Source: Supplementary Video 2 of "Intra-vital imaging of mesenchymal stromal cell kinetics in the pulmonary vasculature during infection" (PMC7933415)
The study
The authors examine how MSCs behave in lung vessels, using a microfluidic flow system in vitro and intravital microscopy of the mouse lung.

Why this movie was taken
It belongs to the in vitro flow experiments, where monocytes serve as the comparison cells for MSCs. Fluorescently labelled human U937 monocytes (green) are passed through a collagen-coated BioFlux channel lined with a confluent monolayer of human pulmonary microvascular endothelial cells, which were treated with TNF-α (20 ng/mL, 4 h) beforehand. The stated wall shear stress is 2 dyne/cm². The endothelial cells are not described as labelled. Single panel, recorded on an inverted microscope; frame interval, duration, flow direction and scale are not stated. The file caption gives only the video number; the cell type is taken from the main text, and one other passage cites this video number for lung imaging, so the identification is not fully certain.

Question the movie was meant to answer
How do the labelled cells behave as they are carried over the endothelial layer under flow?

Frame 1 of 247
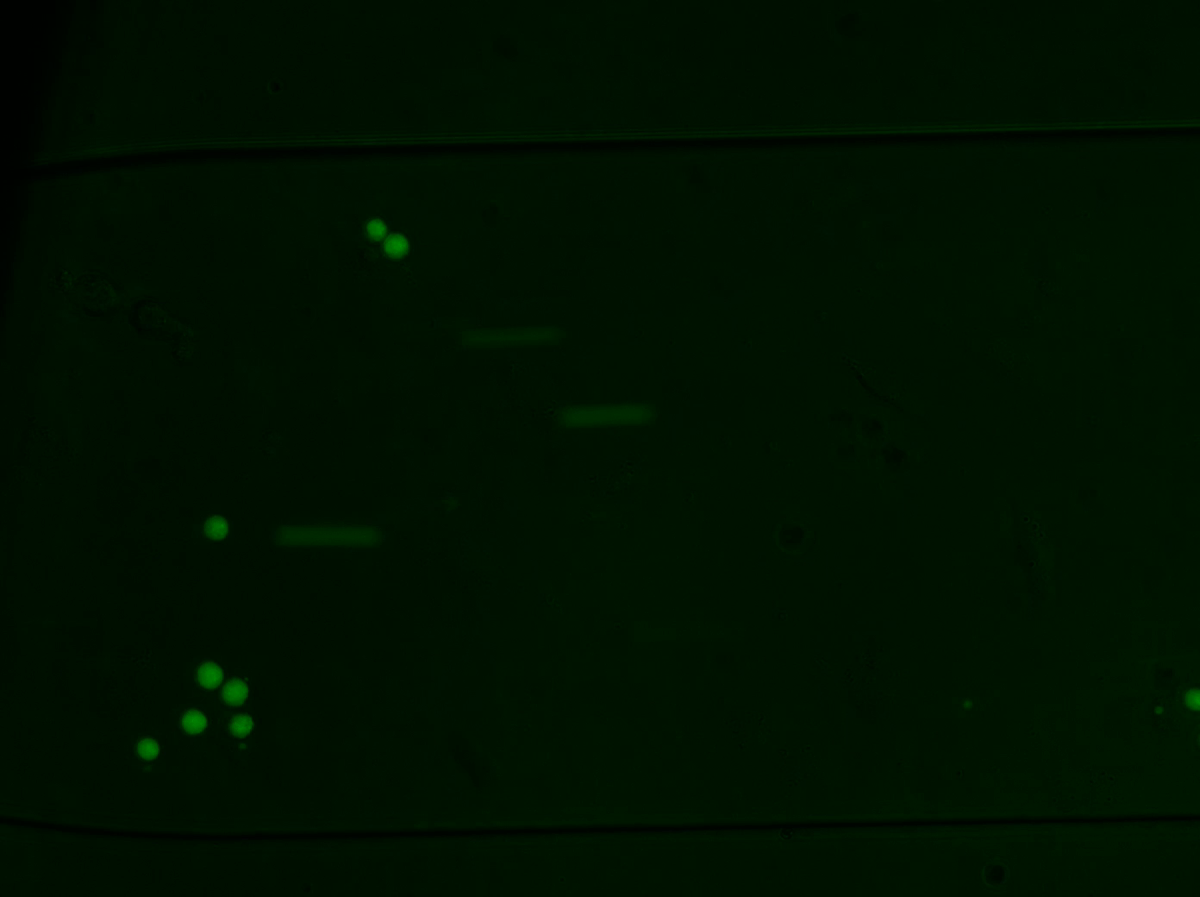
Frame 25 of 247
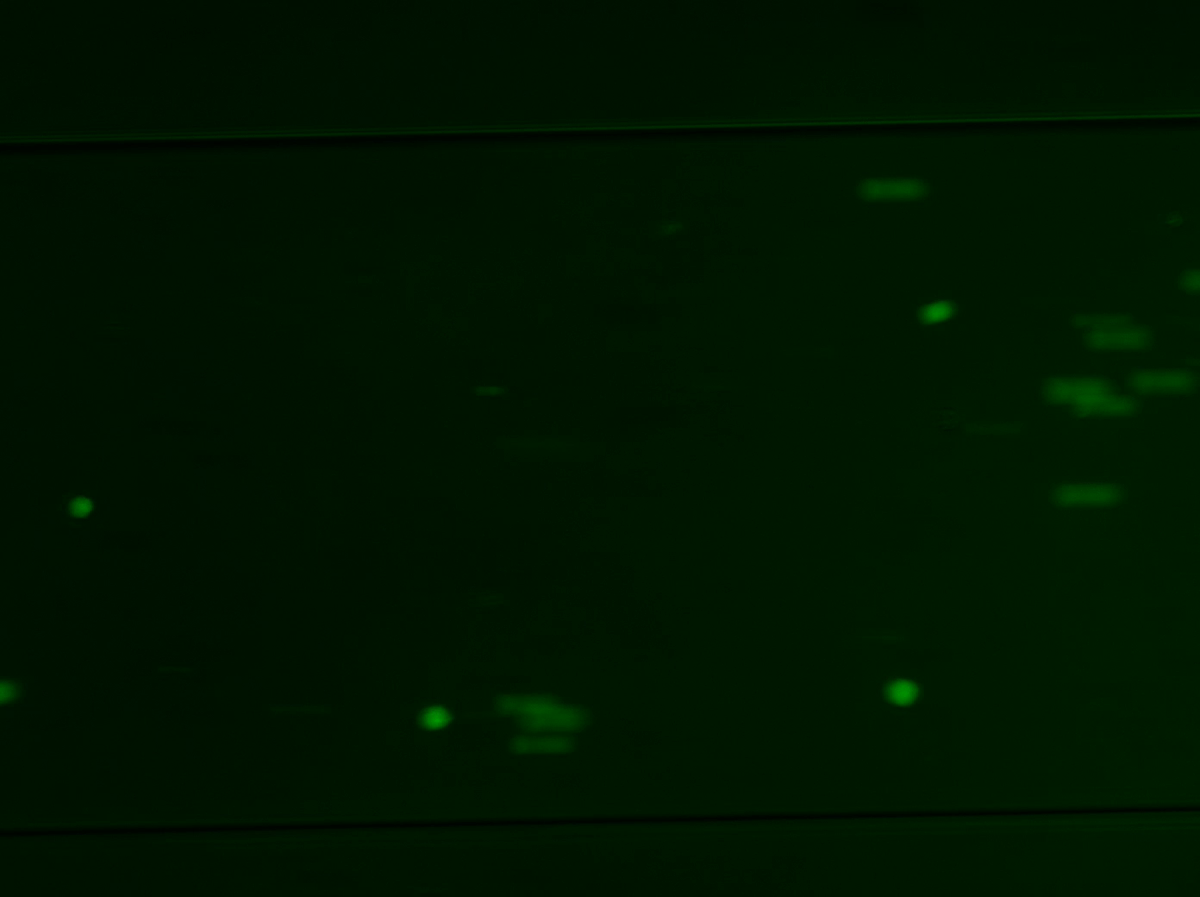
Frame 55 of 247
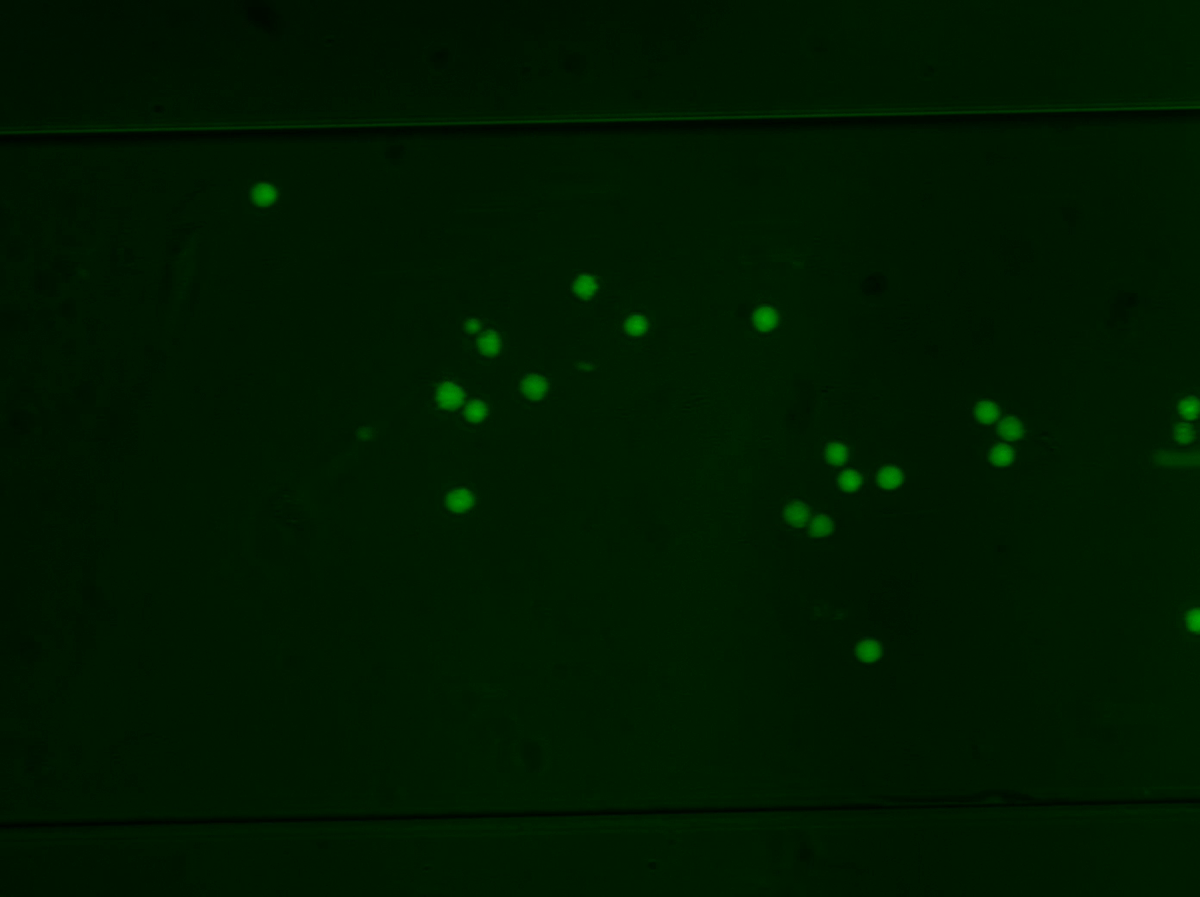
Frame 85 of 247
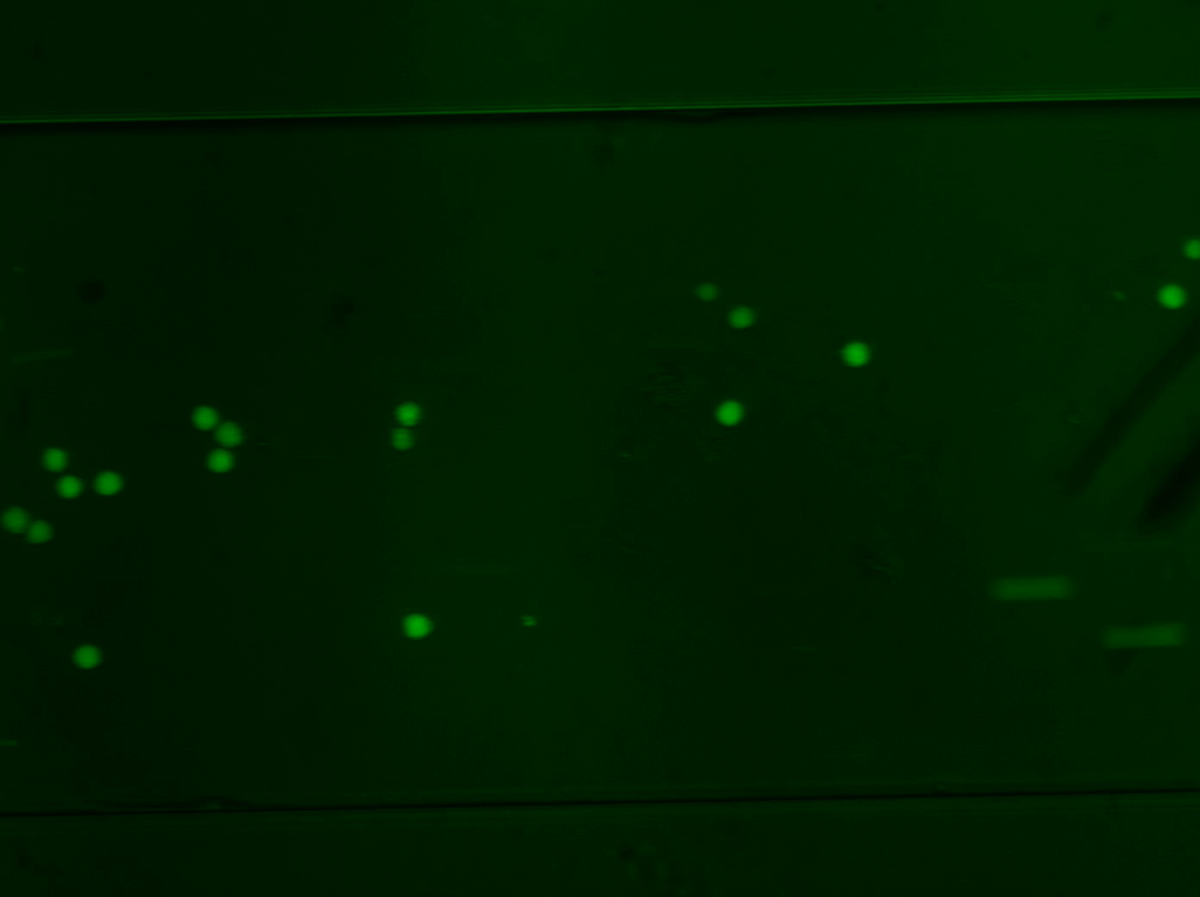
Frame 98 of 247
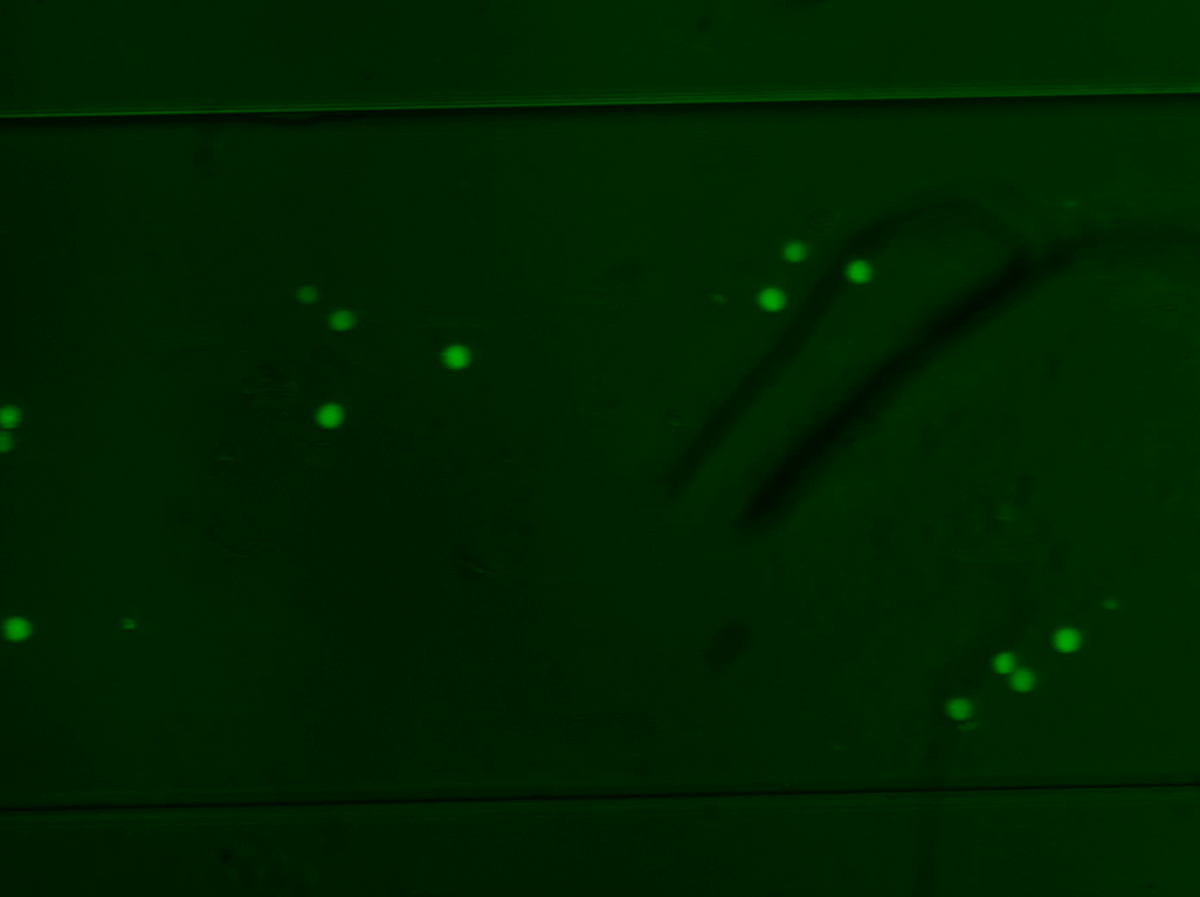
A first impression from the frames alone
About a hundred arrested monocytes but no visible capture, so arrest may predate this flow phase. Frames: the survey shows about a hundred firmly bound cells. Many free cells pass, yet none is seen to tether, roll and stop, and none detaches. Inference: the bound population may come from an earlier stage, such as cell loading, a flow pause, lower initial shear or long accumulation, rather than from capture at the stated 2 dyne/cm². The alternative is capture too rare to catch in a short moving view. This changes what the movie says about adhesion under flow: it would show resistance to shear more than capture under shear.

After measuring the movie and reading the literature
Short moving view cannot reveal how monocytes attached
The labelled cells are already stuck when the moving camera reaches them and no whole cell was seen to stick or let go, but each spot is watched too briefly to tell how they attached, and a still in the paper of the same stretch of channel holds six cells that the movie lacks.

The deciding test cannot be run: no fixed-field recording at constant shear from first cell entry is available, and the time between this movie and the paper's still is unknown. What follows is therefore about what the movie can and cannot show.

When monocytes settle on inflamed endothelium, being caught from moving fluid and holding on once attached are different abilities. The first reader saw only the second here. That is largely right. The surveyed floor holds 131 stationary objects, some small or dim; 131 of 131 stayed put over 3,772 object-frames. Free cells form one fast class, with 0 of 77 tracks slow enough to be rolling. This does not match the paper's 'marked rolling behavior', at least in this movie.

One exception speaks against the observation: in frames 174-175 a small object flows in, stops, and stays until it leaves view. It has about a quarter of a normal bound cell's area and may be a fragment. No whole cell was seen to stop. My synthetic control was passed 72 of 72 but was easy, and dim or late arrests could be missed.

The absence says little. Each object is watched for a median of 27 frames, and tracked free cells covered about 51 field-lengths. Zero captures still allows a rate that would build the observed density in about 1,280 frames, five movie lengths (my arithmetic).

Fig. 2B, opened in full and in crops, shows the same stretch of the same channel: 34 of 40 figure cells match the movie, against at most 12 within 30 px in randomised layouts. That comparison is flattered by an alignment started by eye on hand-read points. Six of 40 cells are only in the still. Two bright cells are only in the movie, one of them uncertain. If the still is later, six attached; if earlier, six detached. Streaks suggest flow in the still, but a pause in between is not excluded. The 34 shared cells show that most of the population was stable, which fits either history.

I favour build-up during flow at about 0.6, because Methods describe application at 2 dyne/cm2 and stasis only for MSCs, and an earlier hold at about 0.25. Both are inferences. No adhesion mechanism was tested.

The distinction itself is known: PMC3182247 shows it for MSCs, and PMC7910588 uses deliberate holds for monocytes in BioFlux. What remains is a caveat on one control: Video 2 documents firm adhesion, not rolling or whole-cell capture.

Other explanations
1. Attachment mainly in an earlier stop, loading step or low-shear phase (about 0.25). For: 0 whole-cell captures, 0 of 77 rollers, 34 of 40 cells unchanged; BioFlux protocols with deliberate holds exist (PMC7910588). Against: the null is weak; no pause is described for monocytes. Not excluded.
2. Too mixed or otherwise undecided (about 0.1).
3. Stuck debris or label rather than adherent cells (under 0.05). Against: most are round and cell-sized; some differ between still and movie. A minority of the 131 are dim or small and may be debris.
4. Tracker missed whole-cell captures: possible for dim or late events, unlikely for bright ones.
5. Fig. 2B differences are stitching doubles: possible for single cells, unlikely for all six; the single cell above the new pair at the same x is not doubled.

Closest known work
PMC3182247 (opened), nearest: MSCs do not interact with TNF-treated endothelium under continuous flow but adhere after a 10-min stop and mostly resist flow. Same capture-versus-retention distinction; differs in cell type and in having a documented pause.
PMC7910588 (opened): BioFlux, THP-1 monocytes perfused at 2 dyn/cm2, then 10-40 min adhesion periods before washing; differs in cell type and declared hold.
PMC4155837 (opened): flow assay that sweeps fields, about 10 s each for rolling, after a timed bolus; lymphocytes on liver endothelium at lower shear.
PMC13403075 (passages opened; abstract): about 40 adherent monocytes by 3 min at much lower shear.
Left as new: only the reading of this one movie, and that Fig. 2B is the same channel at another time. No new biology.

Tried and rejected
Mid-field starts and ends of stationary tracks in the printed lists were mostly channel-wall features or breaks at the exposure drop of frames 165-166; those lists were long and may be cut. Rollers: 0 of 77. Ordering still and movie by residues: five of six still-only sites blank, one with faint debris that could suggest a cell had been there earlier, not decisive. Shear could not be checked without a frame rate. The Fig. 2B scale bar implies a channel of about 180 micrometres (my reading of), less than the roughly 350 I recall for this plate; unresolved, not used.

